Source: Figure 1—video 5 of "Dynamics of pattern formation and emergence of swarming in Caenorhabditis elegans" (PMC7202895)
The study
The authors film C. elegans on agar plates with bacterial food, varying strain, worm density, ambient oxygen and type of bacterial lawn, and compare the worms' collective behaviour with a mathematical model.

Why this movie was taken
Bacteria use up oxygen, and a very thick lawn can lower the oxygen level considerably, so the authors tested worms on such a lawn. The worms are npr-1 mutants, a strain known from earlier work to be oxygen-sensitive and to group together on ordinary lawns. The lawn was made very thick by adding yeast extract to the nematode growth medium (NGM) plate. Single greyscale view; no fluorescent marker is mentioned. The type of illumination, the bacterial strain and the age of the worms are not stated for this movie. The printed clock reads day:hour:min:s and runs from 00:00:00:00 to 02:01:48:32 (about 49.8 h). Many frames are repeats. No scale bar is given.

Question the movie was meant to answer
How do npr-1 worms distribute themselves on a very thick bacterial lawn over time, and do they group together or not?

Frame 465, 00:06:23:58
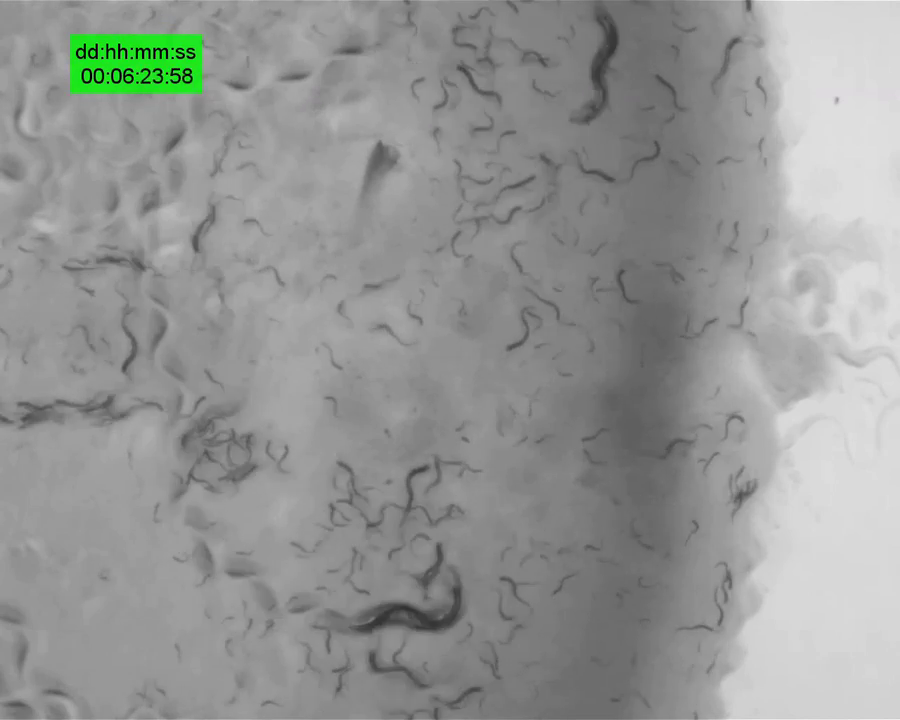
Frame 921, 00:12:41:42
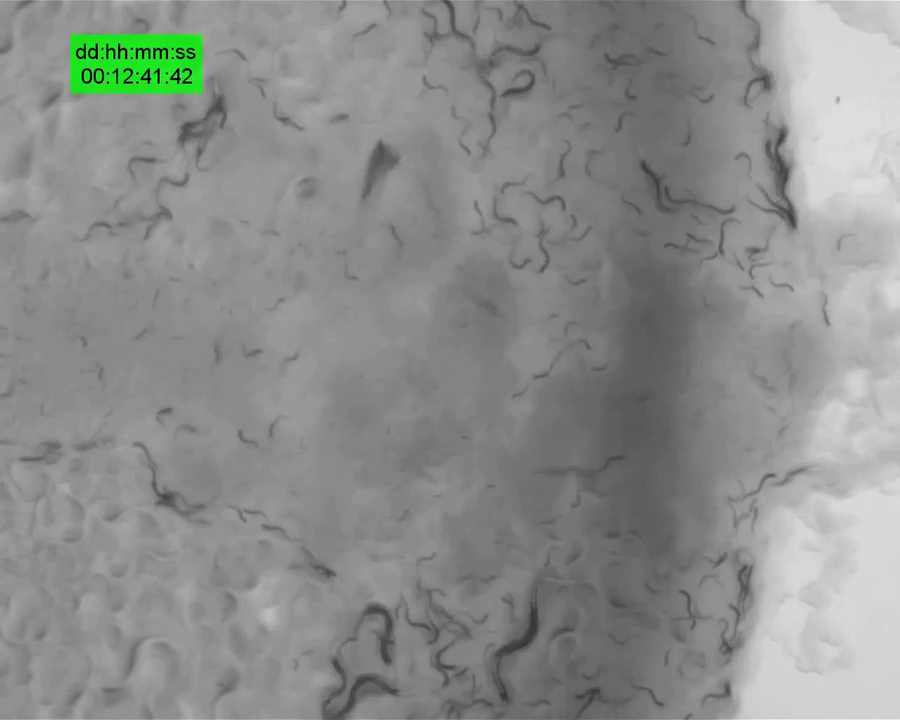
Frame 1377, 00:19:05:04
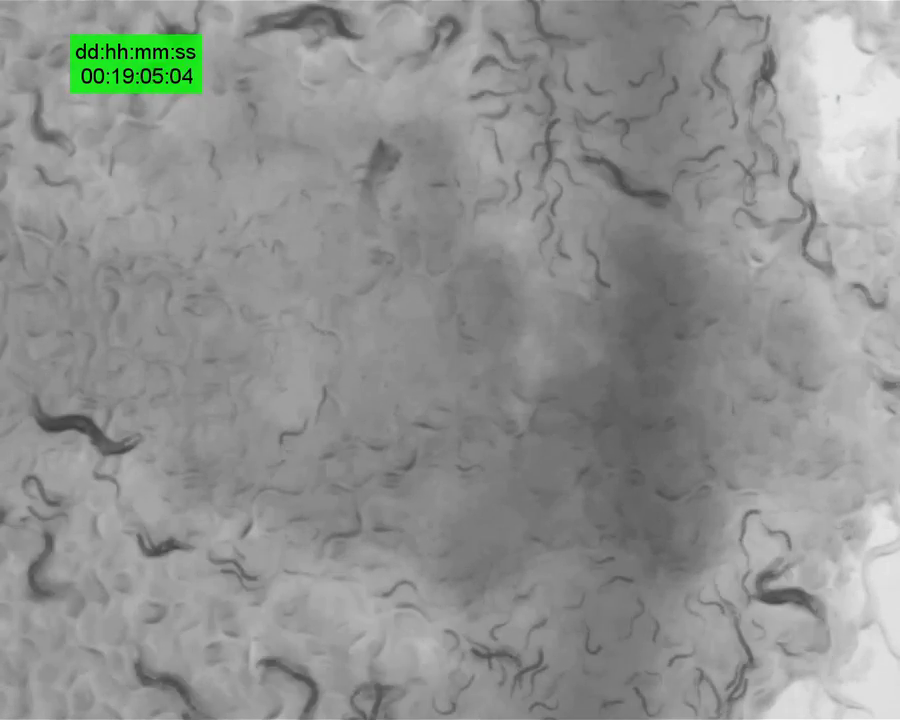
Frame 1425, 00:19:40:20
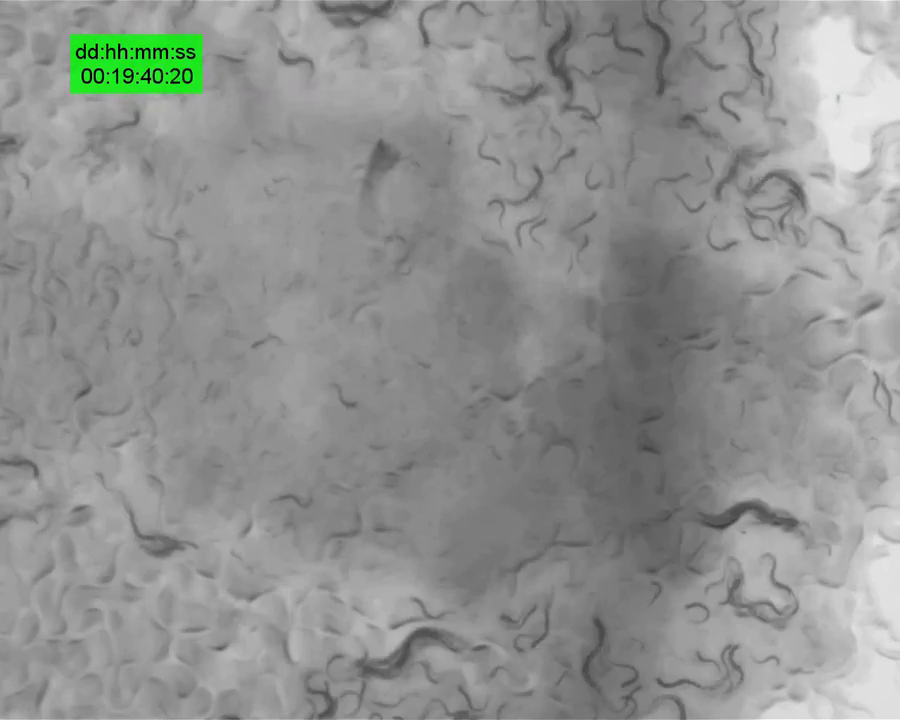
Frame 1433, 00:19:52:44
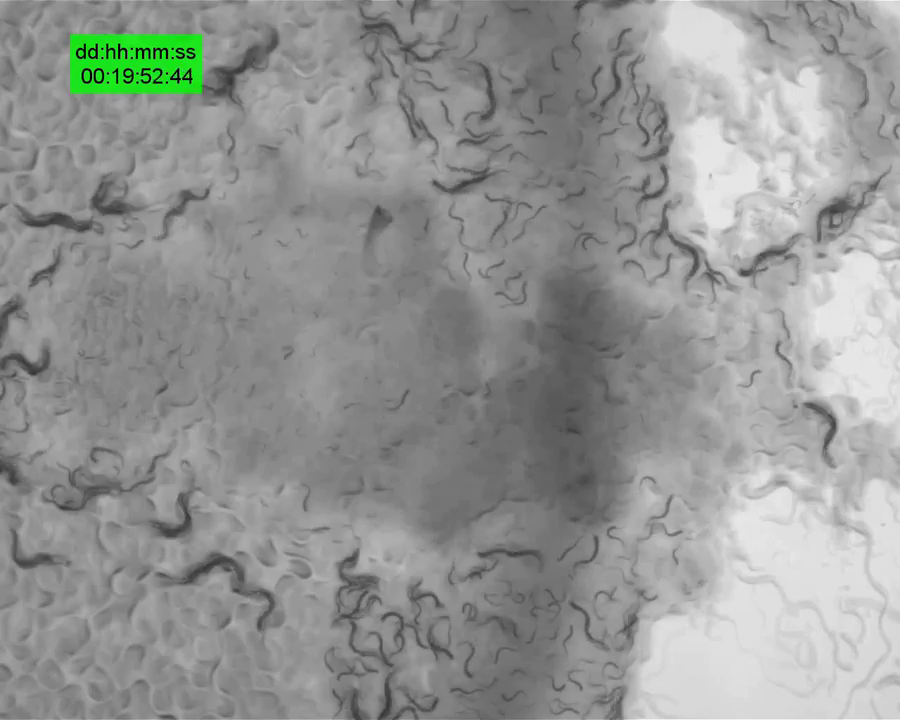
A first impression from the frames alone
The last food refuge lies where the border band was already darkest in the first hours. Frames: the stretch of border between the two later fronts already looks darkest at about 01:27 to 04:15. It is nearly empty of large worms by 10 to 15 h, while the same band above and below stays occupied and later pales. This stretch then persists as the core to the end. Inference: a small early difference may be self-reinforcing. Few grazers leave more bacteria, denser bacteria lower oxygen or otherwise discourage settling, and that leaves still fewer grazers. This would be patterning by consumer and resource feedback rather than uniform depletion.

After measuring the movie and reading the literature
Last ungrazed food formed around the thickest spot
In the one movie of worms on a very thick bacterial lawn, the food they left longest was centred on a spot of the lawn's rim that was already darkest when filming began, but the patch grew to twice that spot's length and its edges did not follow the early darkness, so a causal link is untested.

The decisive tests were not possible: there is one plate, one spot, no replicate, no oxygen measurement and no worm-free control. Amplification, the one part of the feedback idea that could be checked here, was not supported.

Oxygen-sensitive worms usually gather on the thick rim of a bacterial lawn. On this extra-thick lawn they left one stretch of rim nearly alone, and the bacteria there lasted longest. Was it marked from the start?

Partly. After the two views were registered (scale 0.73, r=0.97), the later darkest region contains all of the early dark spot to frame 3400 and 79% at the end. Of 41 neighbouring rim positions, all 10 darkest at the start were still dark at 25-31 h. But 10 of the other 31 were kept as well, including some of the palest, while seven darker positions to the south were lost. The spot marks the middle of the refuge and not its edges. Correlations with later darkness and worm cover weaken with time and do not pass a shift test after 20 h. Across the whole field early darkness predicts nothing useful.

The order of events is clearer. The spot is 0.08-0.09 absorbance units darker than its flanks in the first half-hour and stays so for five hours. Motion there starts equal to or above the flanks, eases at 3.5-6 h and is about half by 8-10 h; extra darkening starts at 6-7 h and reaches 0.20 by 19 h. Missing grazers therefore did not create the spot during filming. At 25-31 h large worms cover 0-0.5% of the six core bins and 6.6-12.9% of five of the eight bins outside. They begin to enter from about 34 h.

Within the core the darkest bin gained least and the palest most, opposite to simple amplification, though saturation could hide it. Bacteria that keep growing wherever worms stay away explain the data. Entry geometry, or a disturbance along the same strip, also remains possible. The avoided zone included pale interior lawn.

The source paper already says that the centre thickens and that animals avoid it, and its one figure of this experiment is a still. What remains new is the early spot, its place inside the refuge and the timing. Nearest other work covers food depletion by npr-1 groups, attraction to thick borders and hypoxic food leaving. I judge this a modest extension of a stated result. A thick spot placed off centre would decide it.

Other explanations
1. Self-reinforcing loop (the reader's idea): about 0.2. For: contrast doubles and motion falls first or together. Against: the darkest bin gained least; the core gain is roughly uniform.
2. Geometry: fronts came from upper left and lower left, so the middle is eaten last whatever its start. For: distance from the core centre orders worm cover better than darkness (0.94 vs 0.56 in size; p 0.07, the floor); a pale segment was kept. Against: the centre was chosen after seeing the outcome. About 0.15 as sole cause.
3. Seeding or handling disturbance: early worm clumps, pale patches, the comb-like mark and the disturbed lawn edge beside the spot share one horizontal strip. Could set both thickness and worm departure. About 0.1 as sole cause; cannot be excluded.
4. Worms hidden in thick lawn: may account for part of the motion fall, above all for small larvae. Against, for large worms: they are seen inside the core at 14 h (frame 1002) and detected there at 2-11% cover at 44-49 h, at absorbance of about 1.10-1.15. About 0.05.
5. Optical shading or splice: rejected by registration.

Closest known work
Nearest: PMC7202895 (source, opened in passages): same movie; already states that the centre thickens and is avoided. Left as new: the spot was there from the first frames of this view, lies inside the later core, and precedes the fall in motion.
PMC6522220 (passages opened): npr-1 swarming driven by local food depletion; model food starts uniform and plates were made to minimise the thick rim; no ungrazed refuge in the passages read.
PMC12796780 (passages opened): a thick spot placed on a thin lawn as a mimic of the border; thick border has lower oxygen and attracts when npr-1 signalling is low; opposite sign, one-hour assay.
PMC11094273 (review, passages opened): worms favour 5-12% oxygen and avoid below 2%.
PMC10077061 (passages opened): worms leave food at 1% oxygen; uniform hypoxia, not lawn thickness.
Eight searches showed no title or opening on an ungrazed lawn refuge set by early thickness; older non-open work was not searchable.

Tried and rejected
Shading or splice as source of the spot: rejected. Missing grazers creating the spot during filming: rejected, since it is present in the first half-hour with core motion at 41 vs 31 in flanks; events before filming are unknown. Early darkness as a predictor over the whole field (176 blocks): rho with large-worm cover -0.18, -0.10, -0.17 at 10-15, 20-31, 46+ h; off the rim (124 blocks) 0.04, -0.02, 0.04; in the first 6 h off the rim +0.37, so there worms were commoner on darker blocks. Vertical distance from the centre gave 0.51, 0.52, 0.23 overall and 0.47, 0.31, 0.08 off the rim. Early motion vs later darkening: rho 0.09, p 0.36; early darkness vs motion at 0-6 h: rho -0.56, p 0.07. Positive control for the motion measure: it separates core from flanks at 15-19 h (4-11 vs 43-67), except in a window at 17.5 h that spans a brightness step; only core-minus-flank differences are used across that step. A check returned nothing and was rerun as a check. My first version overstated the large-worm contrast, gave 40 h for entry, and rated the loop too high; corrected here.

